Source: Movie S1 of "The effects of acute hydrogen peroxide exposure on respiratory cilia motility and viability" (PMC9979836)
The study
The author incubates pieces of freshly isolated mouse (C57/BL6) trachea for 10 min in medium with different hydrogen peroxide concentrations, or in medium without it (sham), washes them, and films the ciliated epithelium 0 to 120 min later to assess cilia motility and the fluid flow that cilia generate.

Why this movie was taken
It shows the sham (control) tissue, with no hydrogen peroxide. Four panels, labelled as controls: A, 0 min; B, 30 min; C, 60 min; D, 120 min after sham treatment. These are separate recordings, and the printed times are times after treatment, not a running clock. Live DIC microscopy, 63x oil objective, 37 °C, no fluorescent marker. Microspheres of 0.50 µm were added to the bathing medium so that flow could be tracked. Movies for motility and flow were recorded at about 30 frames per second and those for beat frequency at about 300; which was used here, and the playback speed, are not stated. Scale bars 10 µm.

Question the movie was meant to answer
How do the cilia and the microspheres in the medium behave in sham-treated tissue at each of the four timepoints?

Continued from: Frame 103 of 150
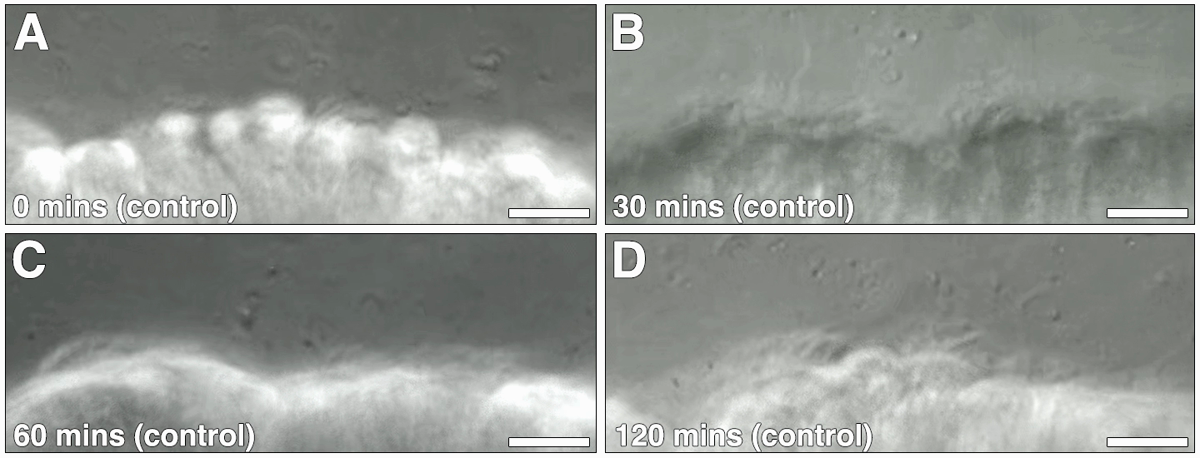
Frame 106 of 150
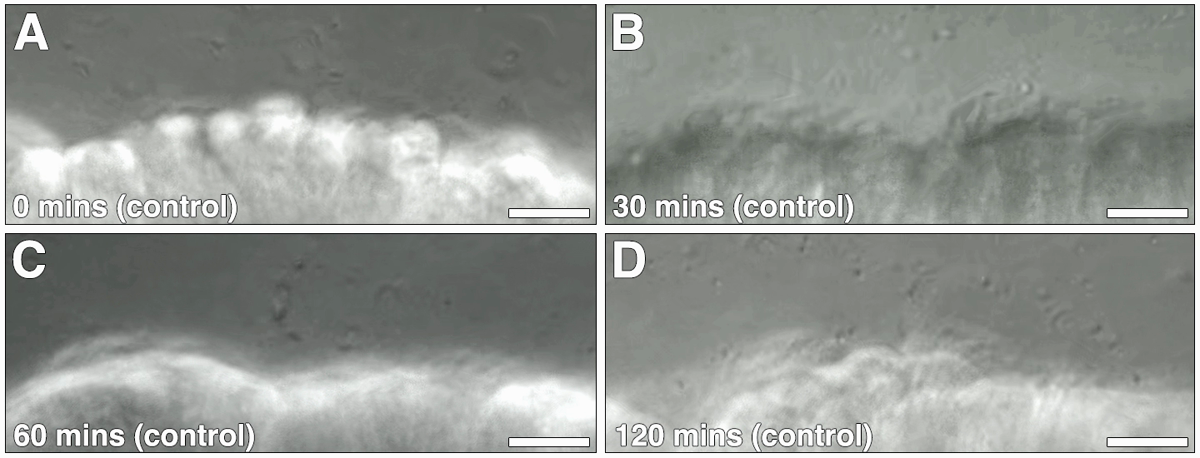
The cilia at 60 min are probably driving the flow themselves, judging from the way a slanting group of particles keeps turning. Beyond the crest its lower part advances about 4 µm and its upper part, 6-7 µm higher, about 3.4 µm, so the forward lean shrinks further though the group is not yet upright. Faster flow near the surface would turn it this way, whereas chamber flow along a passive wall would turn it the other way. Streamlines rising toward the next bulge, or a focus change, could mimic this.

At 30 min, the two ciliated stretches change separately: the upstream fringe turns grainy for one frame, then the tufts beyond the dip rise and splay. They are therefore probably not beating in unison, though aliasing hides any wave direction.

At 120 min, cilia beside the steady dome arch, splay and blur into a lower fringe, while particles above advance 5-6 µm. At 0 min, the arching streaks fade over stationary apices and a clump drifts 2-3 µm.

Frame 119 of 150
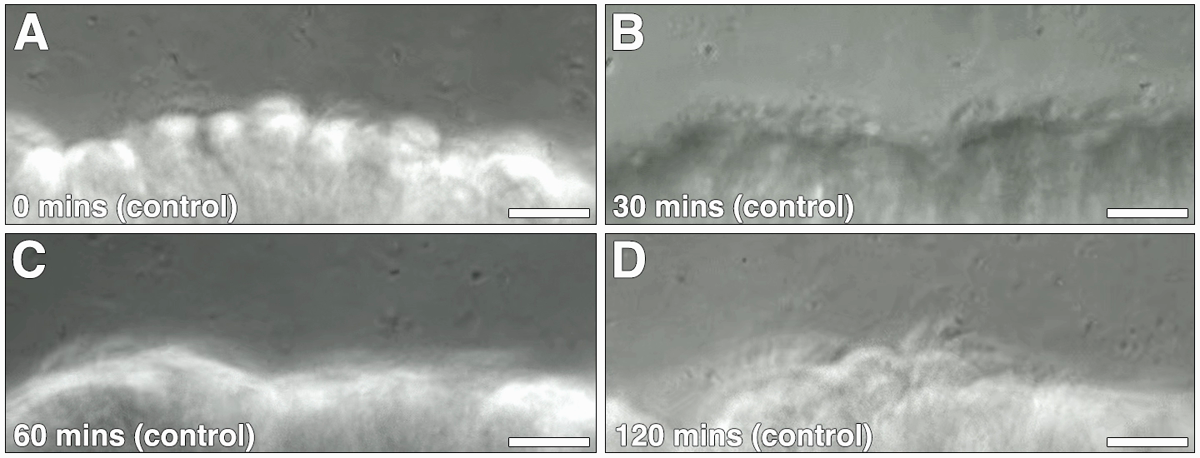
The cilia at 120 min sweep tall enough to reach particles passing over the crest. Beside the steady dome, the tuft goes from an arched, downstream-leaning fringe to long slanted streaks and then a steeper fan about 5-6 µm tall, with a dark particle apparently among its tips, so direct contact with passing material is possible. Well above, particles advance fairly steadily at about 1 µm per frame, indicating sustained flow.

At 60 min the particle group travels about 13 µm in 13 frames and goes on turning slowly: its upper part leads by about 3 µm at the start and is almost directly above the lower part at the end. The continued turn supports faster flow near the cilia, though the difference here, beyond the crest, is small.

At 30 min the fringes look lower and grainier, and the dip's patch brightens once, then fades. A small bright spot beside the dip stays put over the last five frames, perhaps mucus or a microsphere held among cilia, or cilia sampled at similar phases. At 0 min the apices hold still while the mottling over the downstream bulge shifts.

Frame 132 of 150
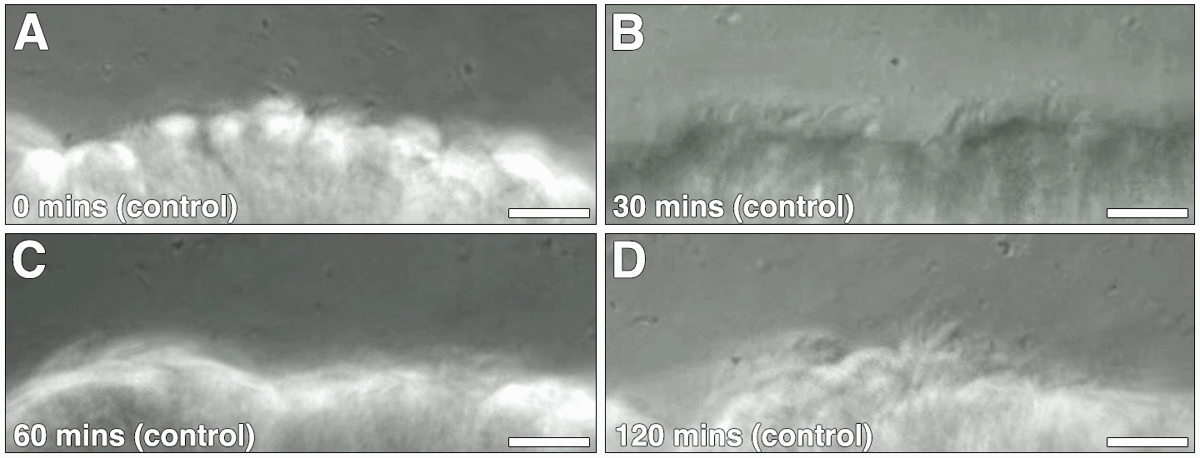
The cilia at 120 min still bend through a wide arc and keep the medium moving, with no sign of fading. Beside the steady dome the tuft drops from its fan to lower, slanted streaks, then rises again into a tall, splayed fan. A compact particle cluster well above the crest travels about 12 µm in the last 9 frames, roughly 1.4 µm per frame. That is a little faster than the rate seen before, but position over the crest and uneven frame sampling could explain the difference, so I would not read it as a stronger beat. Brief standstills around frames 123-127 in the 0, 60 and 120 min pieces are repeated images rather than pauses in beating; the 30 min piece keeps moving through them.

At 30 min the low, grainy fringe lengthens into distinct streaks, leaning the same way on both sides of the dip by the end. The bright spot there is lost midway and returns in the same place. That favours something fixed at the surface that sweeping cilia cover, or cilia resampled at similar phases, over loose mucus.

The 0 min apices stay put, and the 60 min fringe continues to reshape over its bulge.

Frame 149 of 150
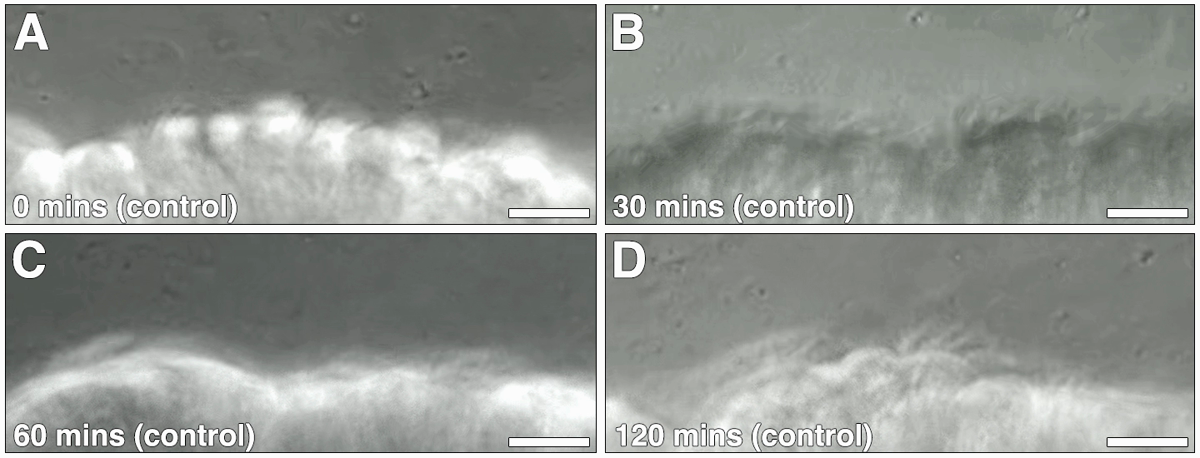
The cilia in all four sham pieces show beating and one-way transport up to the end, so isolation, washing and up to two hours in medium did not visibly stop them. At 0 min a clump close to the apices covers about 12 µm in 12 frames, while one some 7 µm higher moves only about 0.6 µm per frame. Fluid that moves fastest beside the cilia is what ciliary drive predicts, and the reverse of passive flow along a wall. Streaks and dark patches come and go in the cleft behind a stationary apex, probably sweeping cilia.

At 30 min, one large particle well above the tips travels about 18-19 µm in 14 frames, at a fairly steady 1.2-1.6 µm per frame. The fringe below shortens and lengthens repeatedly, ending low and fine. Such smooth motion over cycling cilia is expected when many strokes, out of phase along the surface, sum into a continuous current. The bright spot beside the dip is no longer clear, so whether it was fixed remains open.

At 120 min the tuft beside the steady dome drops from its tall fan to lower, downstream-leaning streaks. At 60 min a clump advances about 9 µm in 8 frames. Unknown timing prevents ranking beat frequency or flow speed.

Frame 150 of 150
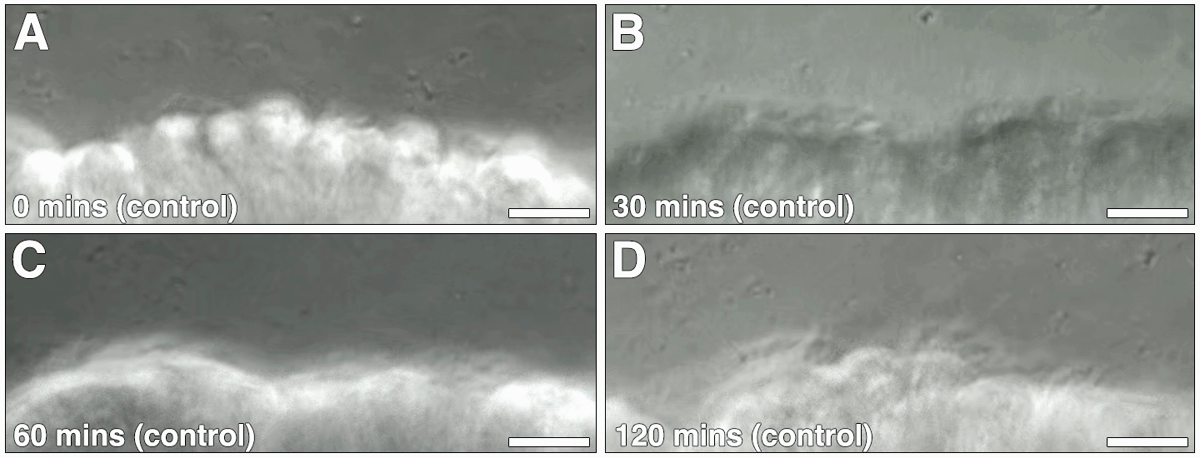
The cilia are still beating in the final step, most visibly at 120 min, where curved streaks arch up on the upstream side of the steady dome and the tuft beyond it becomes finer and less distinct. At 0 min, light streaks replace a smoother dark area in the cleft behind a stationary apex, again probably cilia sweeping through.

The current continues too. At 60 min, two particles well apart each advance about 0.8-0.9 µm, and at 30 min the large particle gains about 1.3 µm, within its earlier range. Matching steps by separate particles at 60 min fit bulk flow rather than independent diffusion.

Overall, the sham cilia retain motility and one-way particle transport at every timepoint. Dynein, its ATP supply and enough stroke coordination therefore probably survive isolation and two hours in medium. Mouse tracheal pieces from the same laboratory likewise kept normal ciliary activity for 2 h even in a simple NaCl/KCl solution [PMC13564408]. This supports the pieces as a baseline for peroxide damage. Background flow is probably minor, because microspheres over tissue given 1% peroxide in this study only jitter, but subtle slowing of the cilia cannot be excluded here.

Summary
Multiciliated cells of the mouse trachea turn ATP into fluid flow: dynein slides axonemal doublets, cilia bend, and asymmetric strokes push medium along the surface. Four separate sham pieces, recorded 0, 30, 60 and 120 min after treatment, each kept cilia beating over stationary cell bodies throughout 150 frames. At 0 min, cilia swept between bulging apices and particles moved one way from the first frames, fastest close to the cells. At 30 min, tufts repeatedly reshaped between upright and leaning forms on both sides of a dip, while particles travelled 18-19 µm in frames 135-149. At 60 min, the downstream fringe nearly alternated between streaks and a smooth arch in frames 78-83, and a slanting group of particles was turned upright as its lower part outran its upper part (frames 94-119). At 120 min, tufts splayed and flattened beside a steady dome (frames 83-132), and suspended material followed the bulge's contour (frames 29-75). Particles kept one direction in every piece. Dynein, ATP supply and sufficient coordination therefore probably survived two hours in medium.

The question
In sham tissue, cilia beat and microsphere-sized particles move persistently in one direction along the epithelium at all four timepoints, with no visible loss by 120 min. The movie answers this clearly for presence of motility and transport, but only partly for performance. Beating shows best at 30 min in frames 20-38, at 60 min in frames 78-83, at 120 min in frames 85-87 and 119-132, and at 0 min in frames 69 and 103. Transport shows throughout, for example in frames 1-11 and 55-69 (0 min), 7-20 and 135-149 (30 min), 94-119 (60 min) and 37-64 (120 min). Typical particle steps are about 0.6, 1.3, 0.9 and 0.9 µm per frame at 0, 30, 60 and 120 min, but unknown timing, repeated or uneven frames and differing regions and heights prevent ranking beat frequency or flow speed. Background flow is probably minor: microspheres over tissue given 1% peroxide in this study only jitter, and over the bulges at 60 and 120 min fluid moves fastest near the cilia.

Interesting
1. Bulging apices at 0 min hold their shape while cilia sweep between and across them. They could be secretory cells or swollen ciliated cells after dissection; later pieces look smoother, but they are different regions. The bulges are clear, their identity is a guess. Test: follow one region for two hours, then stain for acetylated tubulin and SCGB1A1.

2. Flow is strongest beside the cilia on the bulges: at 60 min it rises from about 0.7 µm per frame well above the bulge to about 1.5 near it, and at 120 min from about 1.3 to 2 over the crest, falling to about 0.6 on the flank beyond. Ciliary drive predicts this and passive wall flow does not, though the 30 min piece shows no such rise. The pattern is fairly secure, but why flanks differ, by tissue shape or by local ciliary density, is uncertain. Test: map velocity against height at known frame rate, before and after stopping dynein with ciliobrevin; flow that persists would be background.

3. Ciliated stretches on either side of the dip at 30 min change separately (frames 104-106), suggesting phase offsets or metachronal coordination. Confidence is low because of aliasing. Test: record at about 300 frames per second, measure phase across the dip, and raise medium viscosity to see whether coupling changes.

